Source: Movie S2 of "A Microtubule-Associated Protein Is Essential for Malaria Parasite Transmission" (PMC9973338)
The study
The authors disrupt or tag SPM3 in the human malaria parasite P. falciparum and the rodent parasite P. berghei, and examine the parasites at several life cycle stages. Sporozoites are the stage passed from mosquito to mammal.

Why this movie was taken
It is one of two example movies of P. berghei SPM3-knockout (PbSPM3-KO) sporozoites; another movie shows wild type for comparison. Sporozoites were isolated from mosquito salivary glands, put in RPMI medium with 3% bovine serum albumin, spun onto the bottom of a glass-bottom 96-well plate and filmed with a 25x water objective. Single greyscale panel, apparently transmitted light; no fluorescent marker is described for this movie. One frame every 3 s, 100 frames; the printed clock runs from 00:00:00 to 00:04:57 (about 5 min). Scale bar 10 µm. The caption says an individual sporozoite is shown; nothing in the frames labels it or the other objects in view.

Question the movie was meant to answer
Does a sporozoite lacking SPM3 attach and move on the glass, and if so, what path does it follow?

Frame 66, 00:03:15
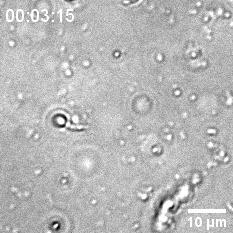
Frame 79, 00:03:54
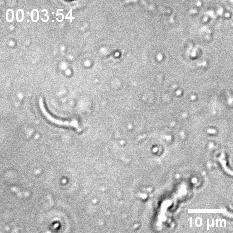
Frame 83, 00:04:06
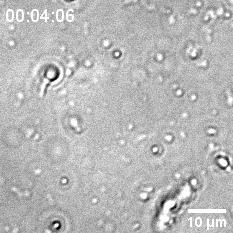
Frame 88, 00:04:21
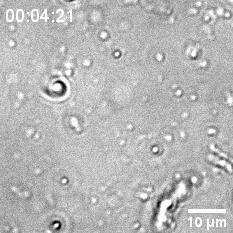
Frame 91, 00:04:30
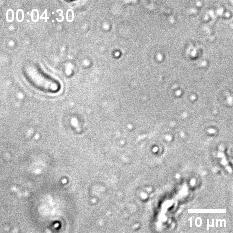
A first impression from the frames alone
Each late run covers only about one to one and a half body lengths, then ends with the rear held and the front free. The frames show three similar cycles: the crescent lies flat, glides for roughly 9-15 s through a third to nearly half a turn, then the front rises while the rear slows. The lifts come about 50 s apart (near 3:12, 4:03-4:06 and 4:51). Inference: this is what one set of adhesions would give if it engaged on landing, was carried to the rear by the motor and was not replaced at the front. The run would last about one passage of an adhesion along the body and leave the cell pinned by its tail. The defect would then lie in renewing frontal contact, not in the motor. Three cycles do not establish a rhythm, and one could not tell failed adhesion from geometric lifting without seeing the contacts.

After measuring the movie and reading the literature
Mutant sporozoite glides one body length, then rears
In three of three late episodes, one malaria sporozoite lacking SPM3 glided about one body length in a clockwise arc and then reared up on its tail, which resembles the helical gliding cycle known from a related parasite.

What cannot be tested comes first: these movies show neither contacts with the glass nor the roll of the cell, so the first reader's mechanism, adhesions carried rearward and not replaced in front, can be neither supported nor excluded.

The observation itself holds, in one cell and three of three late runs. The crescent, about 12 µm long, lies flat and glides; its front covers 1.02, 0.64 and 0.99 body lengths before rearing up, while the rear covers about 1.4-1.6 and slows from about 2 to 0.1-0.4 µm/s. The front appears end-on 54 and 45 s apart, too few intervals for a rhythm.

Several results limit it. Earlier in the movie the same cell's rear travels 2.7 body lengths before a lift. The tail in the first late lift lies beside stuck debris. In run 3 the rear is slowed but still moving when the file ends. The second knockout cell lifts irregularly and often swings about one held end; its run lengths were not measured. The wild-type cell circles with no lift in the frames viewed.

Handedness helps to choose between readings. All seven traced frames of the late runs bend clockwise towards the front. A further check gave 7 of 10 clockwise in earlier frames of this movie, the exceptions being frames 20, 23 and 24, and 13 of 13 in the second knockout: 27 of 30 in two cells. The wild-type cell moved counterclockwise in 80 of 81 steps. Frames within a cell are not independent, the frames were hand-picked, and both cells were chosen by the authors as helical examples.

The nearest known behaviour is T. gondii helical gliding: a clockwise arc, a roll, a lift of the apical end and a flip back, whereas circles run counterclockwise (PMC3906025). I favour this at about 55%, mixed with pauses on the tail that a simple helix does not need. Failure to release the tail is a real rival: sporozoites with a TRAP rhomboid-site mutation move one sporozoite length, stick at the posterior and repeat (PMC3406075).

The source paper already classes the motion as helical, illustrates it with early frames of this movie and compares it with tachyzoites. Figures 5, S3, S4 and S5 hold no motility data. What remains is a small quantitative addition. Figure 4F shows some helical wild-type cells, so scoring handedness in those would tell whether clockwise arcs belong to the mutant or to helical gliding in general. Contact imaging would separate failed front adhesion from a held tail.

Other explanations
1. Front adhesions not renewed (first reader), about 15%. For: front path 0.64-1.02 BL in 3 runs, then tail-held. Against: f20-31 goes 1.9-2.7 BL; equal run length is expected from rivals. Needed test: contact imaging; cannot be run here.
2. Tail not released, about 20%. For: rear slows in 3 of 3 lifts; TRAP rhomboid-site mutants move one sporozoite length, stick at the posterior, disengage and repeat (PMC3406075). Against: those mutants still move in circles; a tail-stuck cell that still adheres in front should stretch, as in LIMP::GFP (PMC5438254), rather than rear up.
3. Debris holding the tail, about 10%. For: 1 of 3 lifts. Against: none seen at the tail in the other 2.
4. Focus or splicing artefact, below 2%. Debris contrast does invert slowly from dark to bright during the movie, so focus drifts, but the ring forms only at the cell front within one or two frames; no duplicate frames (adjacent differences 14.5-17.5).

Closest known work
Nearest: PMC3906025 (passages opened). T. gondii helical gliding: clockwise arc, roll, apical lift, flip; circles counterclockwise. Same sequence and handedness. Differs: species, and long tail-held pauses here.
PMC3406075 (passages opened): sporozoites with uncleavable TRAP site move one sporozoite length, stick at the posterior, then repeat. Same step and held tail; differs in known cause and continued circling.
PMC11631758 (passages opened): opposite flanks give circular or helical gliding, theory for T. gondii.
PMC5438254 (passages opened): tail detachment failure stretches the cell.
PMC12583564 (passages opened): CSP repeat mutants wave or patch-glide with poor adhesion formation.
PMC7351488 (passages opened): defines waving.
PMC3402405 (passages opened): IMC1h-knockout sporozoites meander.
PMC9973338: source paper, opened.
Left as new: only the step length and clockwise handedness of arcs in 2 knockout cells.

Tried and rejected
Automatic segmentation failed in both knockout movies (this movie: 66 of 100 frames found, with jumps between objects) and is not used; in wild type it found 84 of 100. A 50 s rhythm: rejected as established (2 intervals, 54 and 45 s; irregular in Movie S3). A one-body-length limit for all runs: rejected by f20-31. My first statement that the arcs are clockwise was narrowed after a check found 3 counterclockwise frames. Reversed handedness as an effect of SPM3 loss: not testable without wild-type helical gliders, which Fig. 4F shows exist. Two chirality searches returned mostly unrelated papers, so absence from print is not shown.

